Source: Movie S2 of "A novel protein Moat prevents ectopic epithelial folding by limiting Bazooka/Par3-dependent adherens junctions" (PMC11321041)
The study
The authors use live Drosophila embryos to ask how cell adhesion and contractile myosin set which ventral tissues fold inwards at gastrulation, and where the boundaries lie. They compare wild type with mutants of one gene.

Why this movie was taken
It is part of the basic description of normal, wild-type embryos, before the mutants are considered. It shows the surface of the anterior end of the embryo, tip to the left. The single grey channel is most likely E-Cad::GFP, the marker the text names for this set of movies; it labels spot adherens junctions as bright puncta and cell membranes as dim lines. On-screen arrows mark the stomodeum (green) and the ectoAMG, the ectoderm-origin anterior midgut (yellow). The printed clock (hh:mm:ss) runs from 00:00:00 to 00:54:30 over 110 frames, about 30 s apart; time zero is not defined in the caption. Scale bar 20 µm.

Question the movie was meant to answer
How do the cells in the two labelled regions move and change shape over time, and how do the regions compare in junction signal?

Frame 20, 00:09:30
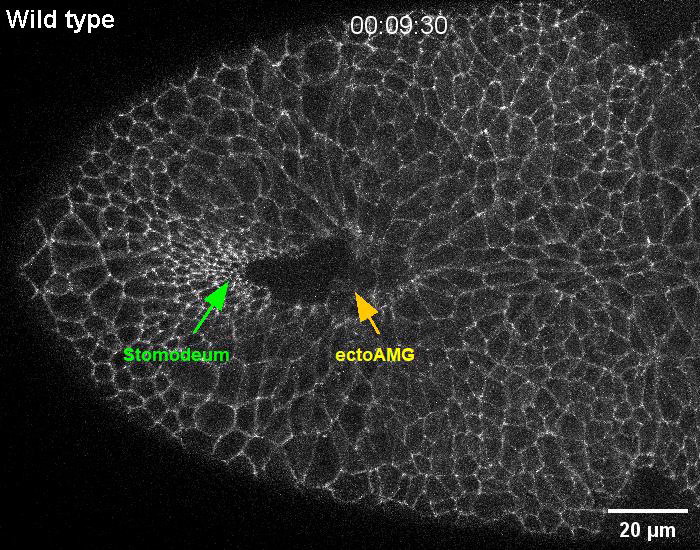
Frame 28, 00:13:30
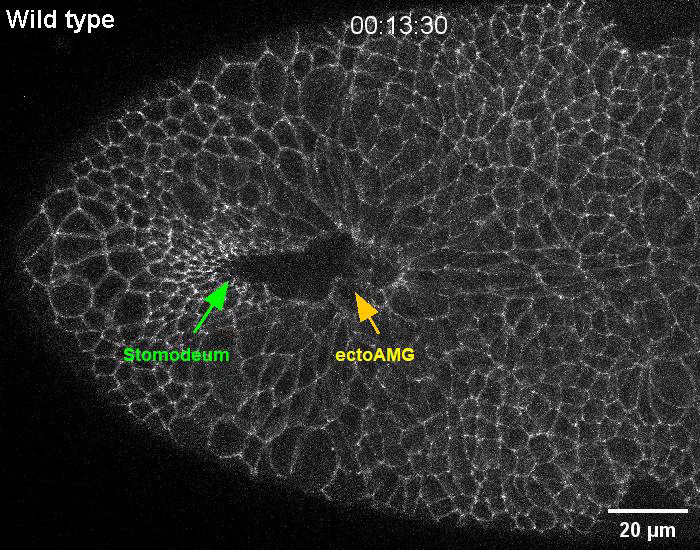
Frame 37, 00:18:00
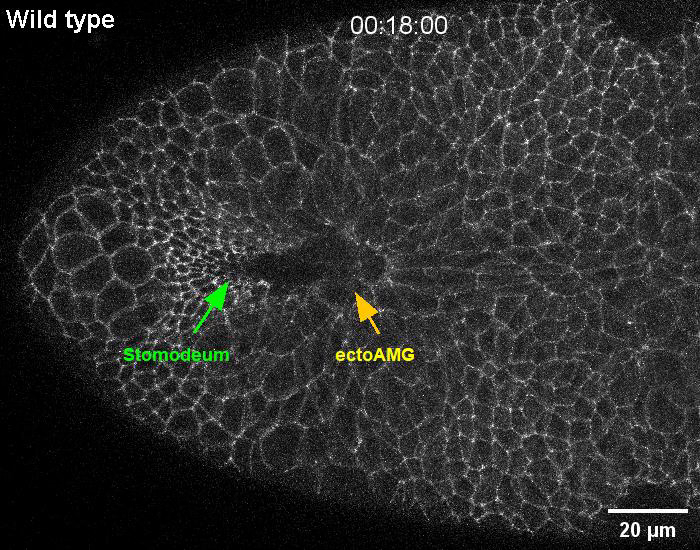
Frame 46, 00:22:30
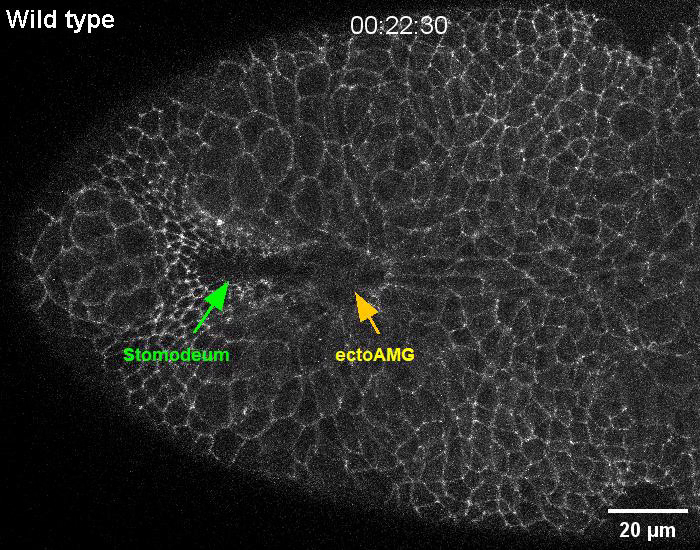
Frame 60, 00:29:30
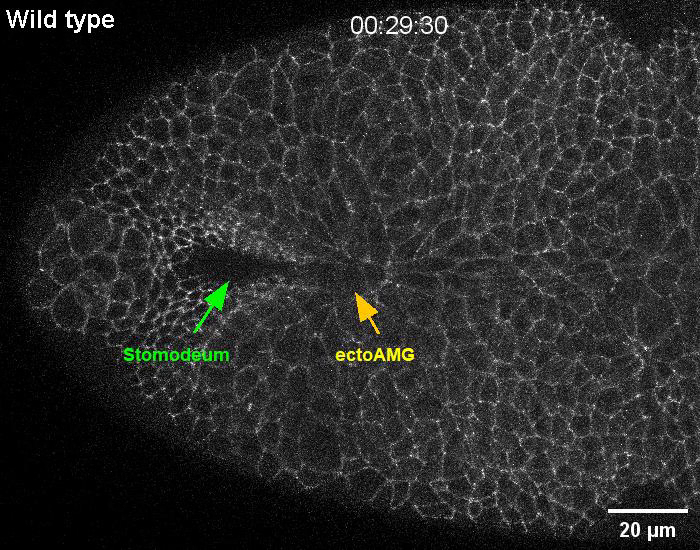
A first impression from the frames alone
Small, puncta-rich stomodeal cells look like an undivided island hemmed in by rounding neighbours. Seen: from about 14:00 large rounded cells appear anterior to the small-celled mesh, and by 18:00-22:30 also beside it. The crescent's edge coincides with the edge of these groups. The anterior group gives way to smaller outlines from about 22:30. The mesh drops while neighbours are still swollen on at least one flank. Established: the fly head divides in patterned mitotic domains at this stage, and mitotic rounding can assist folding elsewhere (tracheal placode). Inference: timed divisions around the stomodeum may compress it, and may also sharpen the step in apical size and puncta density that otherwise reads as an adhesion boundary.

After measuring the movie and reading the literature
Mouth-forming fly cells shrink before their neighbours swell
In one fly embryo, the small cells that fold in to form the mouth are bordered by swelling, apparently dividing cells, but most of their shrinking was over before that swelling peaked and some of them seem to have divided earlier, so the neighbours probably do not make the patch small, although a late push was not excluded.

What cannot be tested here comes first: whether neighbours push on the stomodeum. There is one embryo, one junction marker, no chromatin label and no block of division. Rounding followed by smaller outlines is read as mitosis by inference.

The stomodeum, the future mouth opening, appears in Movie S2 as a crescent of small cells rich in E-cadherin puncta. The first reader called it an undivided island squeezed by rounding neighbours. The layout is real: large round cells lie against it anteriorly (about frames 24-48) and on the upper flank (34-52), then smaller cells replace them. The lower flank is patchier. The mesh slips under at about frames 40-50 while these neighbours are still large.

The order of events argues against squeezing as the origin of small size. In a tracked patch, median cell area falls from 16 to 10 um2 by frame 25, and 75% of the patch's loss to frame 49 is over by then; fastest loss, 6.2% per minute, comes at frames 12-22 when neighbours expand by about 0.5%. The same measurement detects flank rounding (40 to 61 um2, 85th percentile). The two-fold size step and bright puncta exist at frame 1, and bright puncta are seen earlier, in S1. The authors' adhesion contrast does not need divisions to explain it.

Some measurements lean the other way. In frames 1-12 neighbours expand while the mesh shrinks. In frames 31-43 the patch shortens front to back (13.7 to 11.1 um) while widening slightly, and its 85th-percentile cell area falls from 14.9 to 12.4 um2. Loss nearly stops when neighbours shrink. Squeezing would give this; so would a mesh that pulls neighbours early and rolls over the lip late. A late push is therefore open, but not its role in setting cell size.

'Undivided' is doubtful for part of the patch. S1 is the same embryo, earlier (5 of 5 matched frames). There, round cells in and beside the primordium give way to smaller ones at S1 frames 122-139. Six of six seeds, about four cells, reach the mesh area, but four of six end at the on-screen arrow where tracking is unreliable. With about 48 mesh cells, most ancestry is untraced, and narrow cells between the round ones were not seen to divide.

The passages and figures I opened (Figs 1 and 9) do not mention these divisions. The nearest paper, PMC12527948, shows head mitotic domains compressing neighbours that then buckle in cephalic furrow mutants, while string mutants keep other gastrulation movements. What is left is descriptive timing in one embryo. String mutants with a nuclear marker would decide.

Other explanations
(a) Neighbour rounding gives a late push (f32-48) without setting cell size. For: flank +2.6%/min and anterior +1.9%/min at f32-40, AP shortening of the patch, stall at f48-56. Against: at f40-48 the mesh shrinks at -3.5%/min while the anterior group is not expanding (-0.5); zero-lag anterior-mesh rate correlation for f22-57 is +0.32, the wrong sign. About 0.25. (b) Rounding creates the size and puncta step (original reading). For: f1-12 rates. Against: step of about two-fold and bright puncta already at f1. About 0.04. (c) Shrinkage is mainly projection or tilt at the lip. Against: loss in the outer patch before it is seen to slip under. It may explain part of the loss after f40. About 0.06. (d) Earlier rounding inside the primordium (S1 f122-135) helps shape it; the rounding is seen, the effect is untested.

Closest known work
PMC12527948 (opened, passages; nearest): fly head mitotic domains round up, more than double apical area, compress adjacent non-dividing cells, and these fold first in cephalic furrow mutants; btd-stg double mutants lose ectopic folds, while stg mutants keep the cephalic furrow and 'other gastrulation movements'. Same: dividing cells beside small cells that fold in. Different: ectopic head-trunk folds; not the stomodeum in the passages read. What is left as new: only the descriptive timing in one embryo, that the stomodeal patch shrinks mostly before neighbour rounding peaks and that some of its cells appear to have divided earlier. PMC9262390 (opened, passages): oriented divisions and rounding in head domains 1, 3, 5; no stomodeal folding read. PMC12951602 (opened, passages): divisions challenge and refine the mesectoderm boundary; different tissue. PMC11165716 (search listing only). Tracheal-placode rounding: recalled lead only, not found by a check.

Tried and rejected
Dark-hole area as sinking measure: picks up the arrow and loses the pit. First mesh polygon overlapped the arrow: replaced. Seeds A, C, D, G after the S1/S2 join: not relied on, they end at the arrow. Lagged correlations (+0.82 to -0.79): smooth trending series, one embryo, not interpretable. Median area in large-cell groups is noisy from over-segmentation, so 85th percentile and region area were used too. Drift by phase correlation locked to fixed features. S1 as replicate: same embryo. Named mitotic domain or cycle 14 versus 15: cannot be assigned without nuclei. Not run: complete lineage of all mesh cells; division block with nuclear marker (not possible here).

